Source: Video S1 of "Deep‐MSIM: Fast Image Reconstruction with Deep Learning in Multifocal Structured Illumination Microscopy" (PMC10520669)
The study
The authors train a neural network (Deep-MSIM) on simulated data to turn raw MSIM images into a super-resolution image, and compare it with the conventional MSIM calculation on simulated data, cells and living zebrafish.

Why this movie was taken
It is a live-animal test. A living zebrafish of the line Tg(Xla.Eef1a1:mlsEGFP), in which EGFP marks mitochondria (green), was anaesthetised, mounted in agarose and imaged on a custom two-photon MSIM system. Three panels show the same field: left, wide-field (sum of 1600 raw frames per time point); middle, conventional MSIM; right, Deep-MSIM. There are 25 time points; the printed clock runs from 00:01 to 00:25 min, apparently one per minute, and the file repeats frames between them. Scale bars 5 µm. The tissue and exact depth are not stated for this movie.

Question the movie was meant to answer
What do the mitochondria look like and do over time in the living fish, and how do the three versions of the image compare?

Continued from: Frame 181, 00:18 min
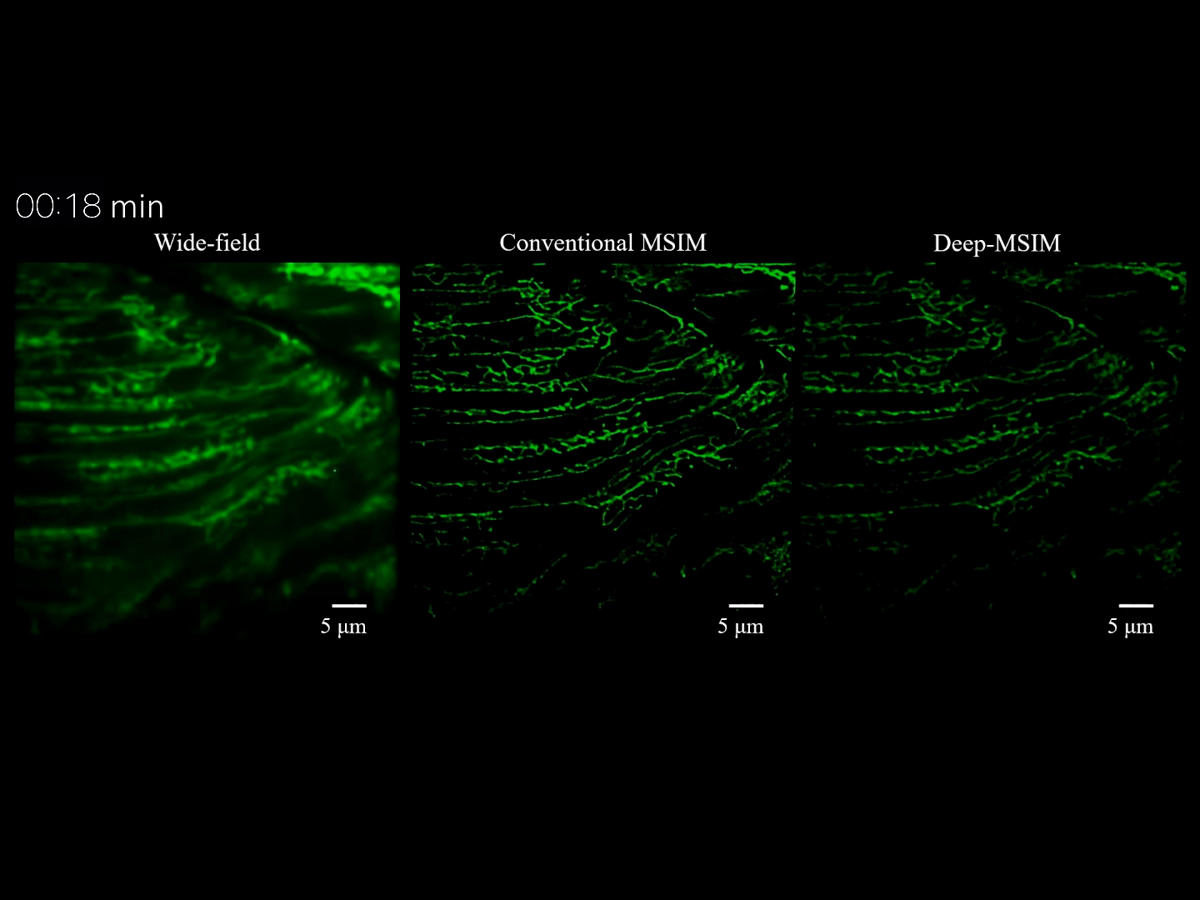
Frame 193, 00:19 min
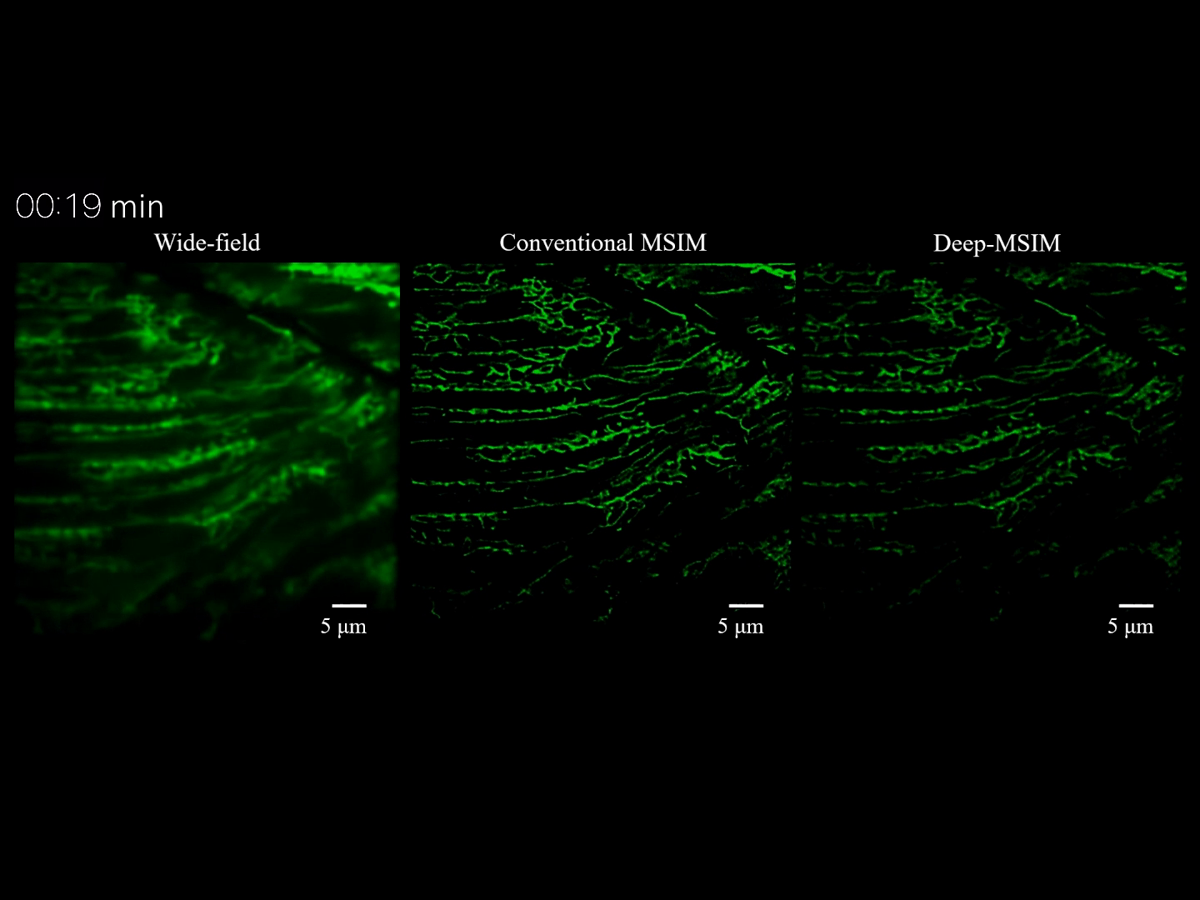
The tissue creeps about 0.5 µm farther toward the oblique gap over two new acquisitions, so the mitochondria keep their lanes while the optical section probably keeps drifting in depth or tilt. The thin tip that lengthened along the gap shortens again by about 1 µm in conventional MSIM, while its bright swelling barely moves relative to the tissue, and the short piece on the swelling's far side stays separate. Retraction and division could produce this, but an apparent extension that starts to reverse within about two minutes fits a filament slipping in and out of focus better.

Changes elsewhere support that reading. In conventional MSIM, a thin thread that crossed the oval clear space to the row below loses its lower half, the fine side thread below the cluster beside the gap becomes a longer hook, and a faint arched thread emerges in the lower fibres. The lanes and the mitochondria beyond the gap persist. The network remains elongated, with no widespread fragmentation.

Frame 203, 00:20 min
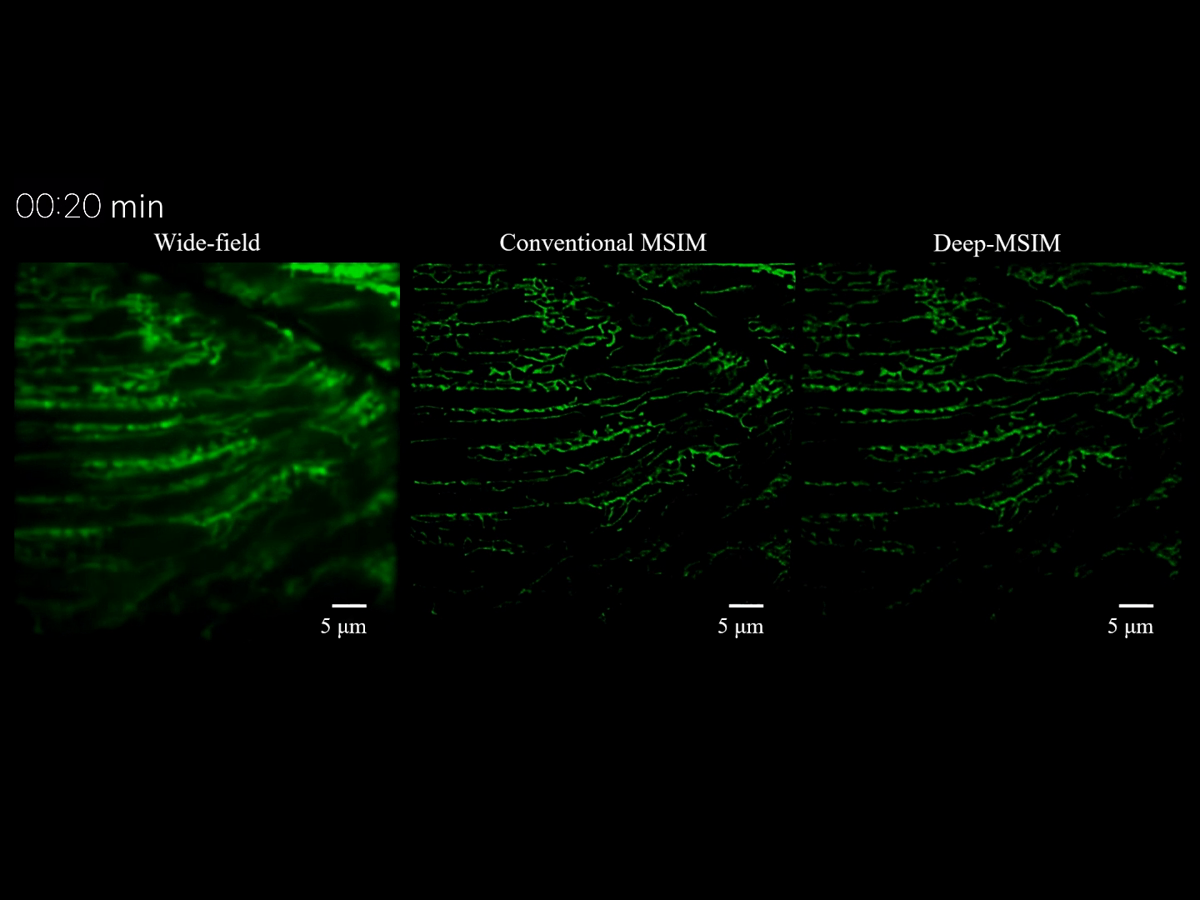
The mitochondria keep their lanes for another minute with very little shared movement, about 0.15 µm, so the tissue's return after the second lurch has almost run down. The optical section probably slips slightly in depth again. Beside the oblique gap, the mitochondrion's outer stretch fades and its remaining thread looks more curved, although its bright end barely moves. The remnant of the thread across the oval clear space shortens further in conventional MSIM. Filaments partly leaving focus explain both more simply than retraction or bending.

Many threads in conventional MSIM turn thinner, dimmer and more broken at once, but Deep-MSIM and wide-field dim only slightly. The beaded look therefore probably reflects reconstruction or display scaling, perhaps with some defocus, rather than synchronous fission. Bleaching cannot be judged either way, because the brightest part of the wide-field view stays at nearly the same level throughout, as it would if each time point were rescaled.

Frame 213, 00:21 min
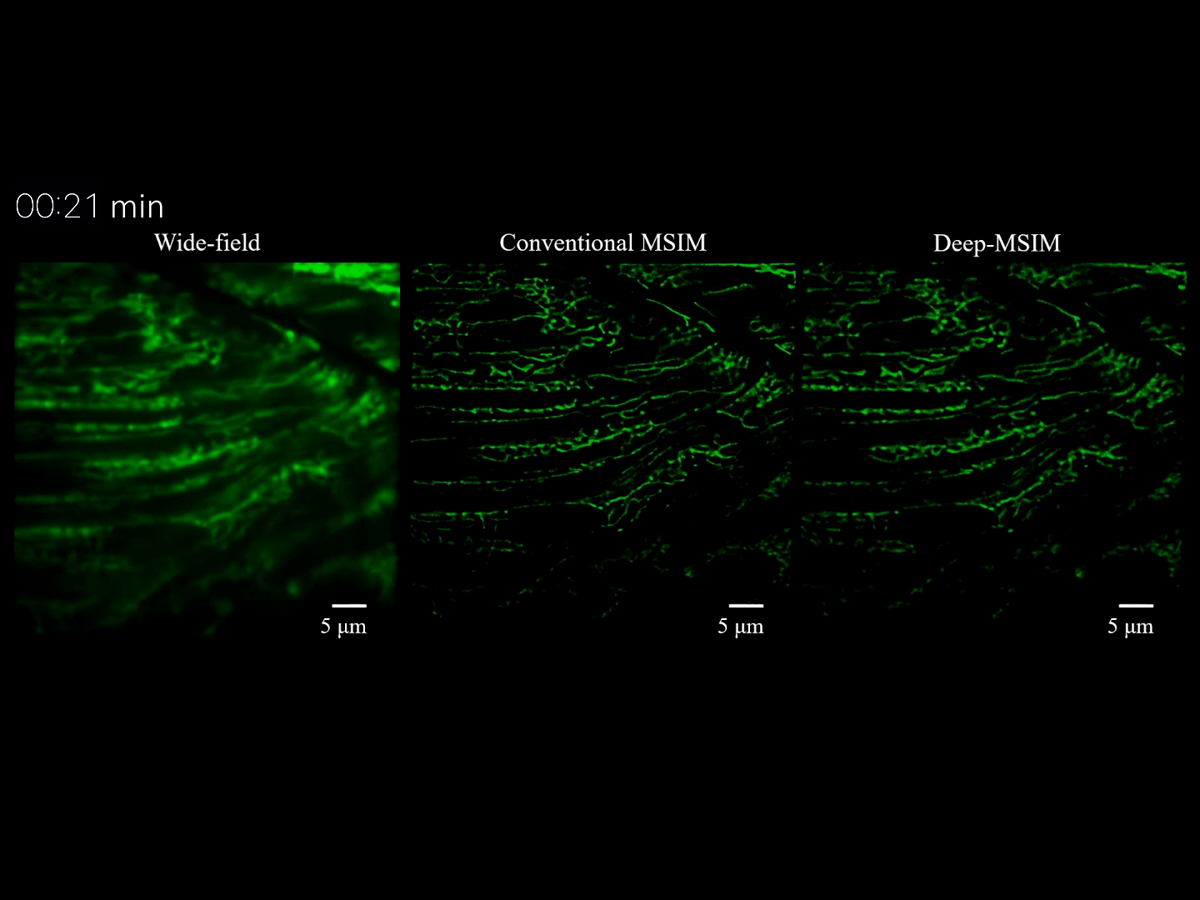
The mitochondria keep their lanes again with almost no sideways displacement, while the optical section probably tilts or shifts slightly in depth. The view holds past the clock turn and then changes once. The mitochondrion beside the oblique gap straightens, its faded outer stretch returns, and its bright end now looks forked, with a separate short filament clearer beyond it along the gap. Branching or division could produce this, but a stretch that fades and reappears within about two minutes fits a filament moving in and out of focus better, which supports last time's reading over true retraction. At the tip of the branched mid-field cluster, a hooked mitochondrion now resolves into small loops, probably for the same reason.

Many threads look fuller and more continuous, especially in Deep-MSIM, without matching wide-field brightening. This quick recovery further weakens fission as the cause of the beading at 00:20. The elongated network persists.

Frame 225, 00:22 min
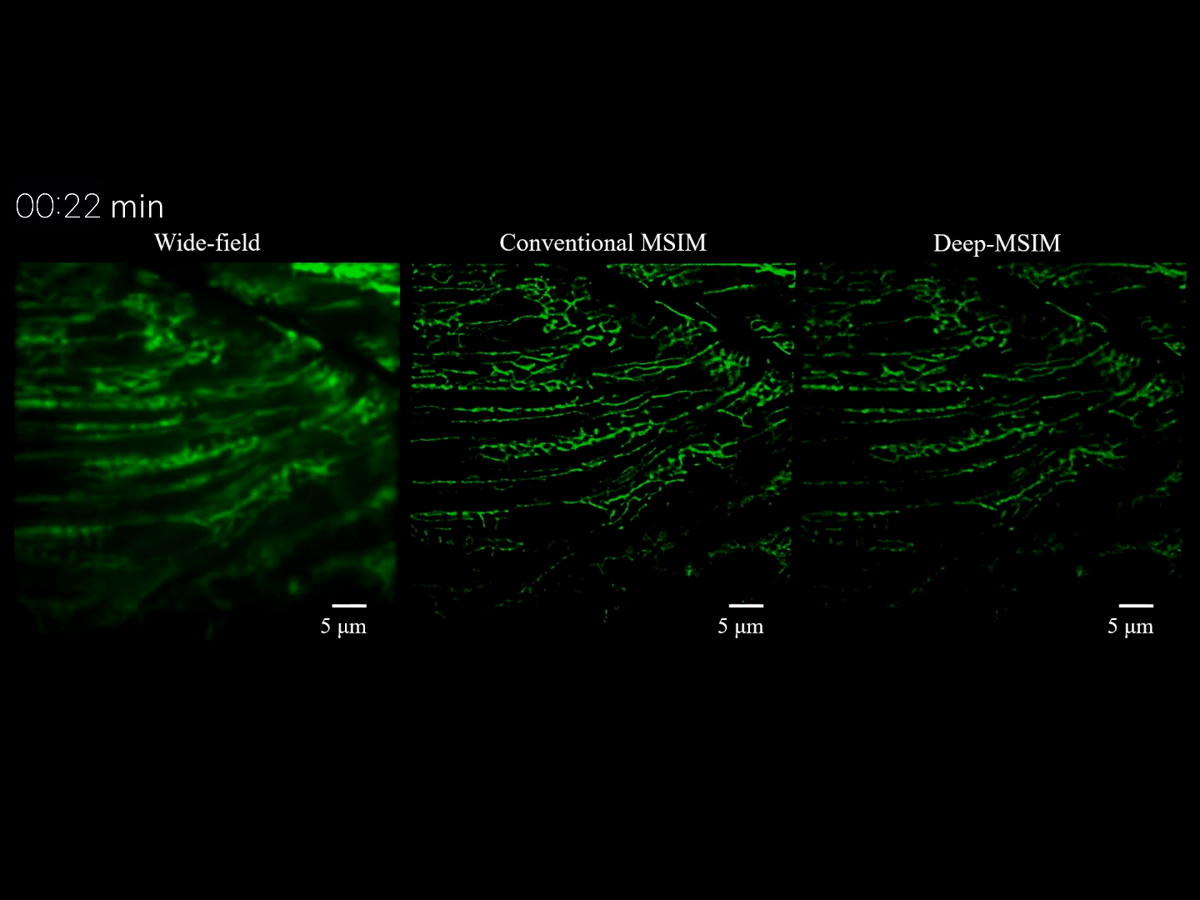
The mitochondria keep their lanes for another minute, with a shared movement of only about 0.15 µm, and the optical section probably shifts slightly in depth again. The mid-field rows and lower web stay in register, so there is no third lurch.

The branched mid-field cluster resolves into a more connected mesh, and the small hooks at its tip look like nearly closed loops. A faint web becomes clearer beside the oblique gap, while the gap-side filament loses about 1 µm from its outer end. Joining of tips could close loops, but a different slice through a three-dimensional network fits these changes better, and the shared matrix label cannot show content mixing.

Threads thicken and look more continuous in conventional MSIM while dimming in Deep-MSIM, with no matching rise in wide-field. These opposite changes argue against swelling or widespread fusion and point to reconstruction or display scaling. The elongated network persists.

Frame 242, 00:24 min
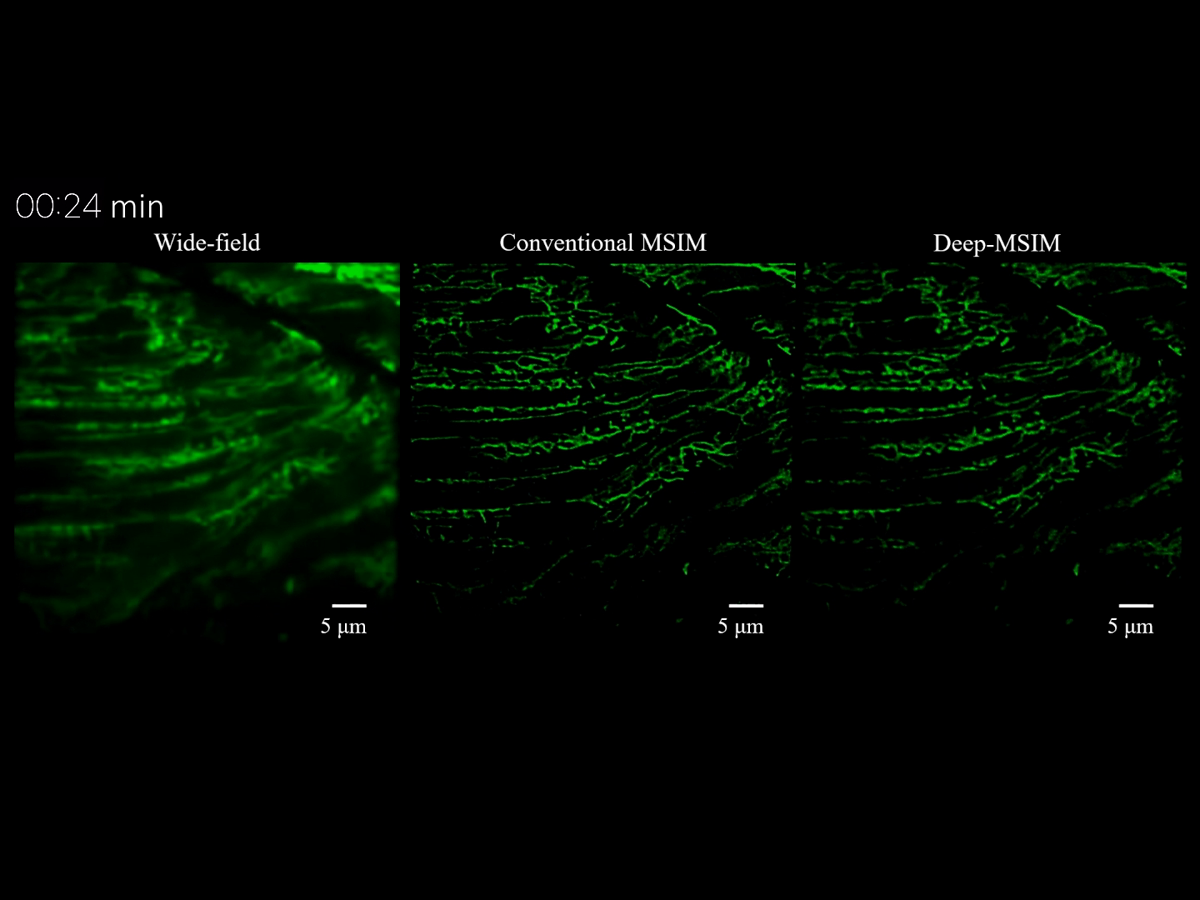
The mitochondria change about equally in each of two new acquisitions, while the tissue moves only about 0.2 µm in all, so there is no third lurch and slow movement in depth is again the likely cause.

The filament bordering the oblique gap loses a further 1.5 µm or so from its outer end, continuing the shortening of the previous minute, and its faint neighbour inside the gap nearly vanishes. At the other end, the filament now looks continuous with the short piece beyond it, from which it had been separated since about 00:18. Retraction at one end and fusion at the other would read this way, but a filament tilting through the section would too, and the matrix label cannot decide. The coarse mesh of the mid-field cluster gives way to finer, partly broken threads, and the thick branched row below becomes patchier.

The breaks look worse in conventional MSIM, which dims, while Deep-MSIM brightens and wide-field changes little. This opposite trend points to reconstruction or display scaling. No widespread rounding appears about ten minutes after the second lurch.

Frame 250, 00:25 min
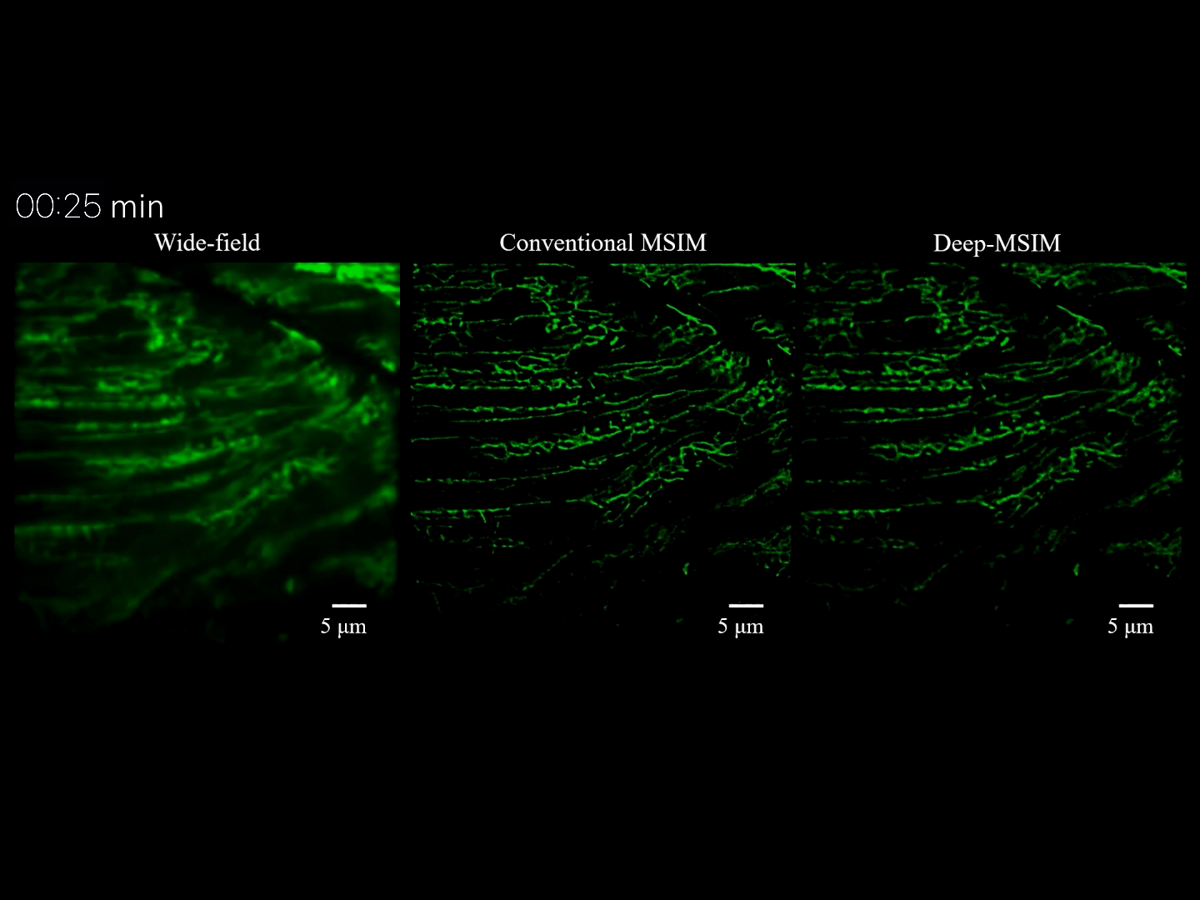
The mitochondria show no change as the clock reaches 00:25, because the last acquisition is simply still on view. The filament bordering the oblique gap, the finer threads of the mid-field cluster, the thick branched row below it and the faint mitochondria in the lower fibres match in shape, place and brightness in all three versions. The match cannot show a quiet minute, or whether the filament's shortened end would have reappeared, as its outer stretch did at 00:21.

Over the movie as a whole, the mitochondria stayed elongated and in their lanes through two tissue lurches and the slow creep before and after each, as expected if they are held between myofibrils, although muscle identity is still inferred from layout. No fusion or division was established, because apparent joins and breaks mostly accompanied tissue movement, probable depth shifts or reconstruction changes. Slow remodelling could be hidden among them, for instance in the filament beside the gap, whose outer end recedes by about 4 µm between 00:19 and the end.

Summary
Mitochondria form a lattice of long files with short crosswise branches, a layout that suggests skeletal muscle. In other striated muscle, such files lie between myofibrils, with branches wrapping the sarcomeres (PMC8554132), and supply ATP close to where it is used. Matrix-targeted EGFP reports their shape and position, not their activity.

The tissue carries these mitochondria in a sawtooth. It creeps about 1.7 µm toward the oblique gap from 00:01 to 00:08, ever more slowly, then lurches about 3 µm the other way by 00:09. It recovers about 1 µm, lurches about 3.5 µm by 00:14, and then returns about 2.7 µm by 00:25, again slowing over several minutes. Mitochondria in separate lanes move together, so none travels on its own. The same slice never comes back: short stretches and side branches keep changing, abruptly at the lurches and gradually between them, probably because depth shifts too. The filament beside the gap lengthens by 00:18, then its outer end recedes by about 4 µm by 00:25. The network stays elongated, without widespread rounding. The 25 acquisitions are about a minute apart, so the speed of each lurch is unknown.

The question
The movie answers partly. It shows clearly that the mitochondria are elongated, locally branched and confined to lanes (00:01, 00:08, 00:25), and that the lanes survive displacement (00:14, 00:19). It does not establish fusion, division or active transport, because tissue movement and probable depth shifts coincide with most local changes.

Wide-field blurs neighbouring mitochondria together. Both MSIM versions separate them into similar thin threads, and their agreement supports the main shapes. Their brightness, thickness and continuity sometimes diverge (00:07, 00:20, 00:22, 00:24), so faint breaks are unreliable. Brightness cannot show bleaching, because the wide-field peak stays constant, as if each time point were rescaled. Without an independent reference, this movie cannot show which version is more accurate.

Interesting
First, crosswise branches give many files a ladder-like look (00:01, 00:19). Sarcomeres in living zebrafish larvae are about 1.9 µm long (PMC3179478), but the rungs here are irregularly spaced, with no clear repeat near that length. I am confident of the branches and doubtful that every sarcomere has one; co-labelling Z-discs or T-tubules in depth stacks would test it.

Second, the tissue lurched twice away from the gap and each time crept back at a slowing rate (00:09 to 00:13, 00:14 to 00:25), with similar creep at the start. Viscoelastic recoil after weak contractions or body movements is plausible, since tricaine at usual doses leaves zebrafish muscle able to contract (PMC4121177); agarose relaxation or slippage is possible too. I am confident of the shared motion but not its cause; faster imaging with beads in the agarose and a labelled muscle membrane, with and without stronger muscle block, would separate them.

Third, mitochondria beyond the gap form a bright, branched network (00:14, still visible at 00:25), unlike the parallel lanes. They may belong to a different fibre type or a non-muscle cell. Confidence is low, because depth and promoter strength also affect brightness; membrane, fibre-type and myoseptum markers would identify it.

